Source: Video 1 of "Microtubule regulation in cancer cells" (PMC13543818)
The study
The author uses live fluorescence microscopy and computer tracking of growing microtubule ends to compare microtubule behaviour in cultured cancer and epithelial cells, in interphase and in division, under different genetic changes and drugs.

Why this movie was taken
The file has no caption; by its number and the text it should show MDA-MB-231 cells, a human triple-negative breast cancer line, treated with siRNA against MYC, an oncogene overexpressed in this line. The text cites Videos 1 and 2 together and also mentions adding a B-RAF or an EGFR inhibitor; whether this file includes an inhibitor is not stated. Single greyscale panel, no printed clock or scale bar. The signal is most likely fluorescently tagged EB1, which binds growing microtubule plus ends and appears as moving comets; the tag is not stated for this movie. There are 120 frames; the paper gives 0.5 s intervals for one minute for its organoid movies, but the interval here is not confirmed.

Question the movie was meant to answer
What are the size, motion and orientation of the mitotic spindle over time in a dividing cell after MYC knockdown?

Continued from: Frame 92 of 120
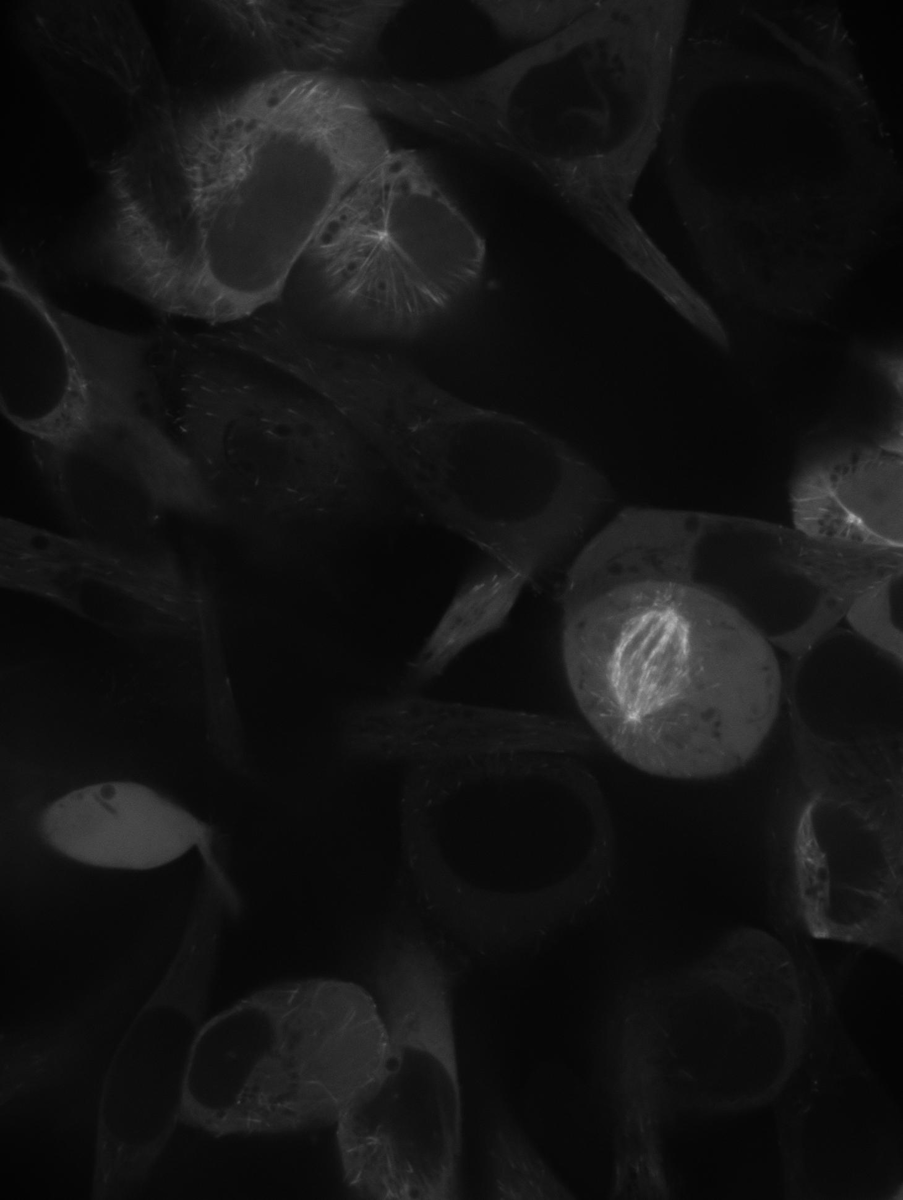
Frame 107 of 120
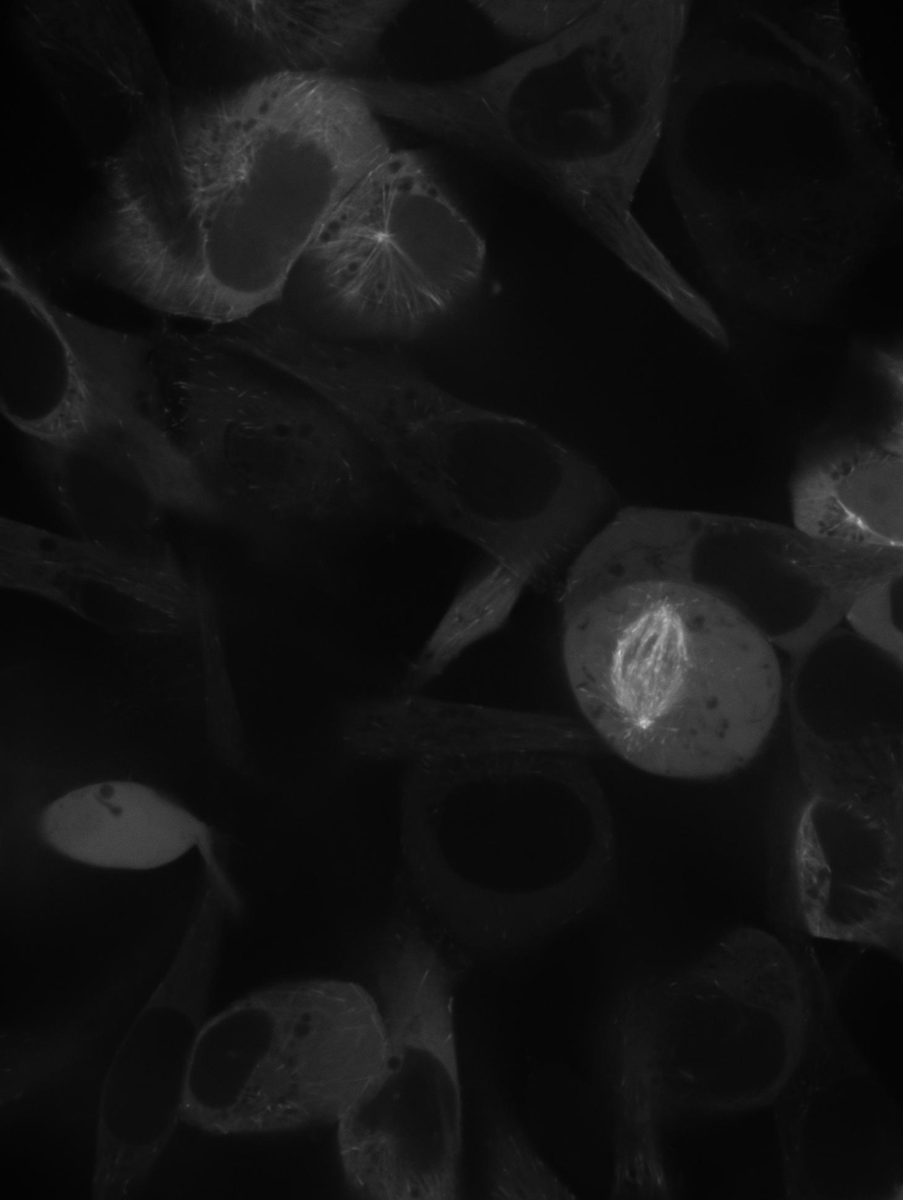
The spindle resumes its interrupted return swing. It holds its angle through roughly the first half of the interval, then turns about 9° in the direction it was moving before the pause, slowing toward the end. This weakens the damping idea from frame 92: the second return now totals about 15°, in two steps, so the lull was not a settling to rest.

The poles contribute unequally this time. The inner pole travels about twice as far as the outer, away from the side cortex, so the turn pivots nearer the outer end. The longest astral streaks from the inner pole still run to the side cortex while the pole moves away from it; others point into the open cytoplasm. Microtubule contact with that cortex has therefore not been lost. Probably the dynein grip there slackened or was overpowered while the microtubules remained, but growing ends pushing off that cortex would explain the same picture at least as simply.

Projected length rises by perhaps 5% and the inner pole sharpens, which fits a tilt flattening out, as on earlier returns. Without a furrow, this isn't evidence of anaphase.

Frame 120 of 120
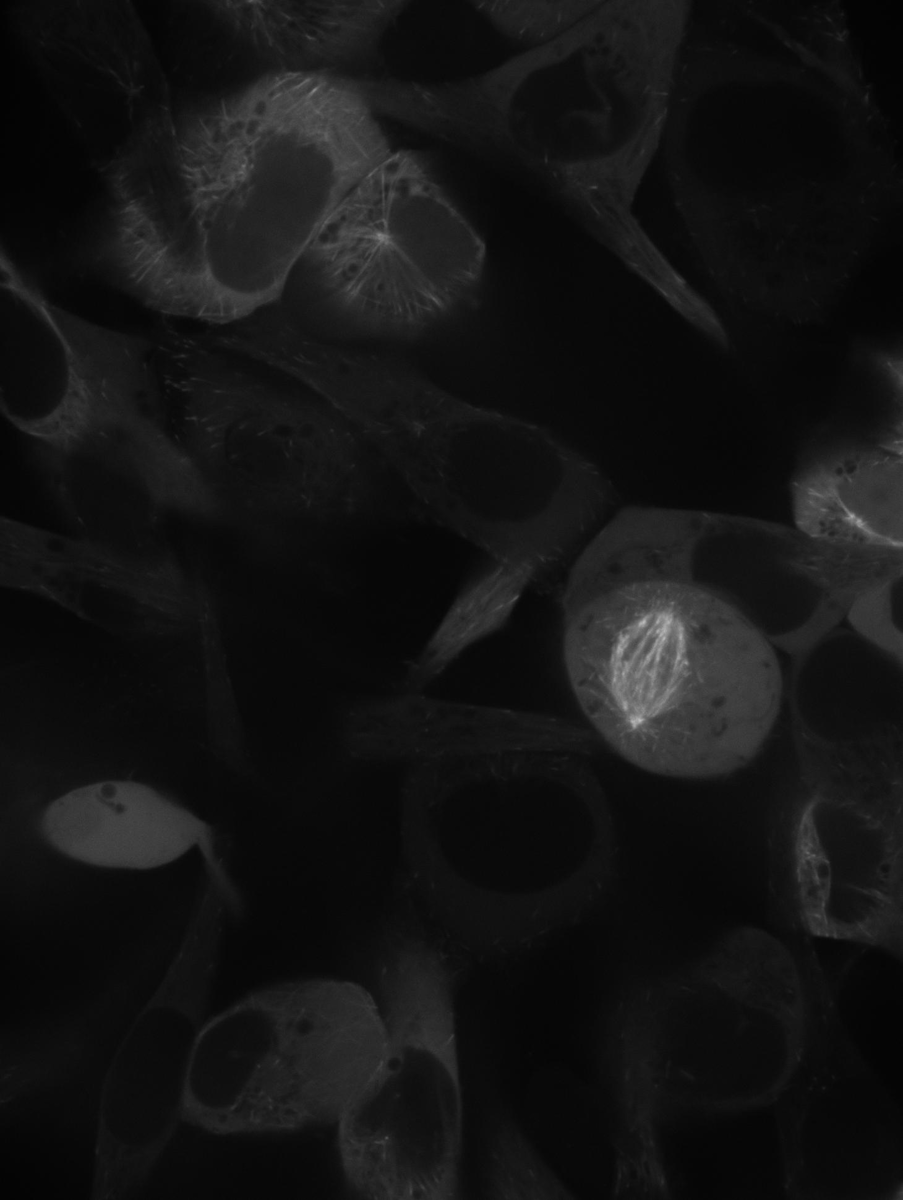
The spindle reverses once more and begins a third swing in the first direction, so its return ended soon after frame 107. It drifts a degree further, holds its angle until just past the middle of the interval, then turns roughly 5° as the inner pole moves back toward the side cortex. The outer pole shifts a little the same way and stays broad.

Astral streaks reach from the inner pole to that cortex before the pole starts moving. Renewed cortical pulling along them, probably by dynein, would fit. However, similar streaks were already there while the pole was moving away, so contact alone does not set the direction, and the force must change at the cortex or on the opposite pole; pushing at the outer pole remains possible. Swings in this direction have begun about 45, then 65 frames apart, with uneven size and pauses, so the rocking is recurrent but irregular.

By the end, the spindle is still bipolar, off-centre and nearly constant in projected length, with no furrow or anaphase. Its orientation is therefore far less stable than its size, but without a control the movie can't attribute that to MYC loss.

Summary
The mitotic MDA-MB-231 cell keeps a compact bipolar spindle while its orientation repeatedly changes. Microtubules growing within the spindle and outward from its poles carry the tag, probably EB1; the streaks rearrange throughout, and in the interphase neighbours the tag moves as directed comets, as expected from continuing polymerisation.

With the interval unconfirmed, times are frame numbers. The spindle swung about 25° by frame 17 and a little over 30° by frame 25, where it reversed; it was back near its starting angle by frame 44. A second swing of nearly 20° began near frame 49 and peaked near frame 66. It turned back about 8°, paused from about frame 79 to 98, returned further until about frame 112, then started a third swing by frame 120. The cell outline and most interphase neighbours stayed nearly fixed, so the spindle turned inside the cell. On each outward swing the inner pole blurred and the projected length fell, and both recovered on the return, so the rocking probably includes a tilt out of the focal plane.

In other human cells, bringing the dynein anchor NuMA to one part of the cortex is enough to pull and rotate the spindle [PMC6037482]. Alternating pulls on astral microtubules probably drive the rocking here, although astral pushing remains possible. No anaphase separation or furrow appeared, so the cell probably stayed in prometaphase or metaphase; its chromosomes are unlabelled.

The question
The movie answers partly. The spindle's projected length stays mostly within a tenth of its starting value, a little over half the cell's diameter, dipping most at frame 25, probably by tilt. Its midpoint stays off-centre but edges inward: the gap between the outer pole and its cortex widens from about a fifth to over a third of the spindle's length. Its orientation rocks irregularly, clearest in frames 1, 25, 44 and 66, with the pause around 92 and late turns at 107 and 120. It ends about 10° from its starting angle, so the rocking causes little lasting reorientation.

Absolute length and speed can't be given without a scale and confirmed interval. One cell without a control can't show what MYC knockdown does, or whether an inhibitor contributed. Breast cancer lines high in MYC and TPX2 have shorter spindles [PMC11040394], so length after knockdown is worth measuring in many cells. Spindles in two other movies of this study, Videos 2 and 3, also rock by 10–40° over a similar number of frames. Their treatments are not known here, so they are not controls, but the rocking is not peculiar to this cell.

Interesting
1. The outer pole lies beside the cortex facing an adjoining interphase cell. That contact might locally concentrate dynein anchors such as LGN and NuMA, as E-cadherin contacts do in epithelial cells [PMC5216124]. Confidence is low: MDA-MB-231 cells lack classical cadherins [PMC2656544], the cells may merely overlap, and the pole drew slowly away from that side. Image NuMA, LGN and a membrane marker, comparing isolated with touching cells.

2. The swings pause, differ in size and sometimes pivot nearer one pole, suggesting independent cortical grips rather than a regular oscillator. Astral streaks reach the side cortex both when the inner pole moves away and when it returns, so contact alone does not set the direction. The movement is clear; the mechanism is uncertain. Cut astral microtubules by laser at either pole, or acutely inhibit dynein, and track both poles in 3D, in control and MYC-depleted cells.

3. Interphase neighbours differ strongly: some have focused radial arrays, others scattered comets, and one bright oval cell shows almost no filaments. Tag dose, focus, cell state or uneven knockdown could explain this. The differences are clear, the cause is not. Measure MYC and tag level per cell, take z-stacks, and repeat with endogenous-level EB1 tagging.

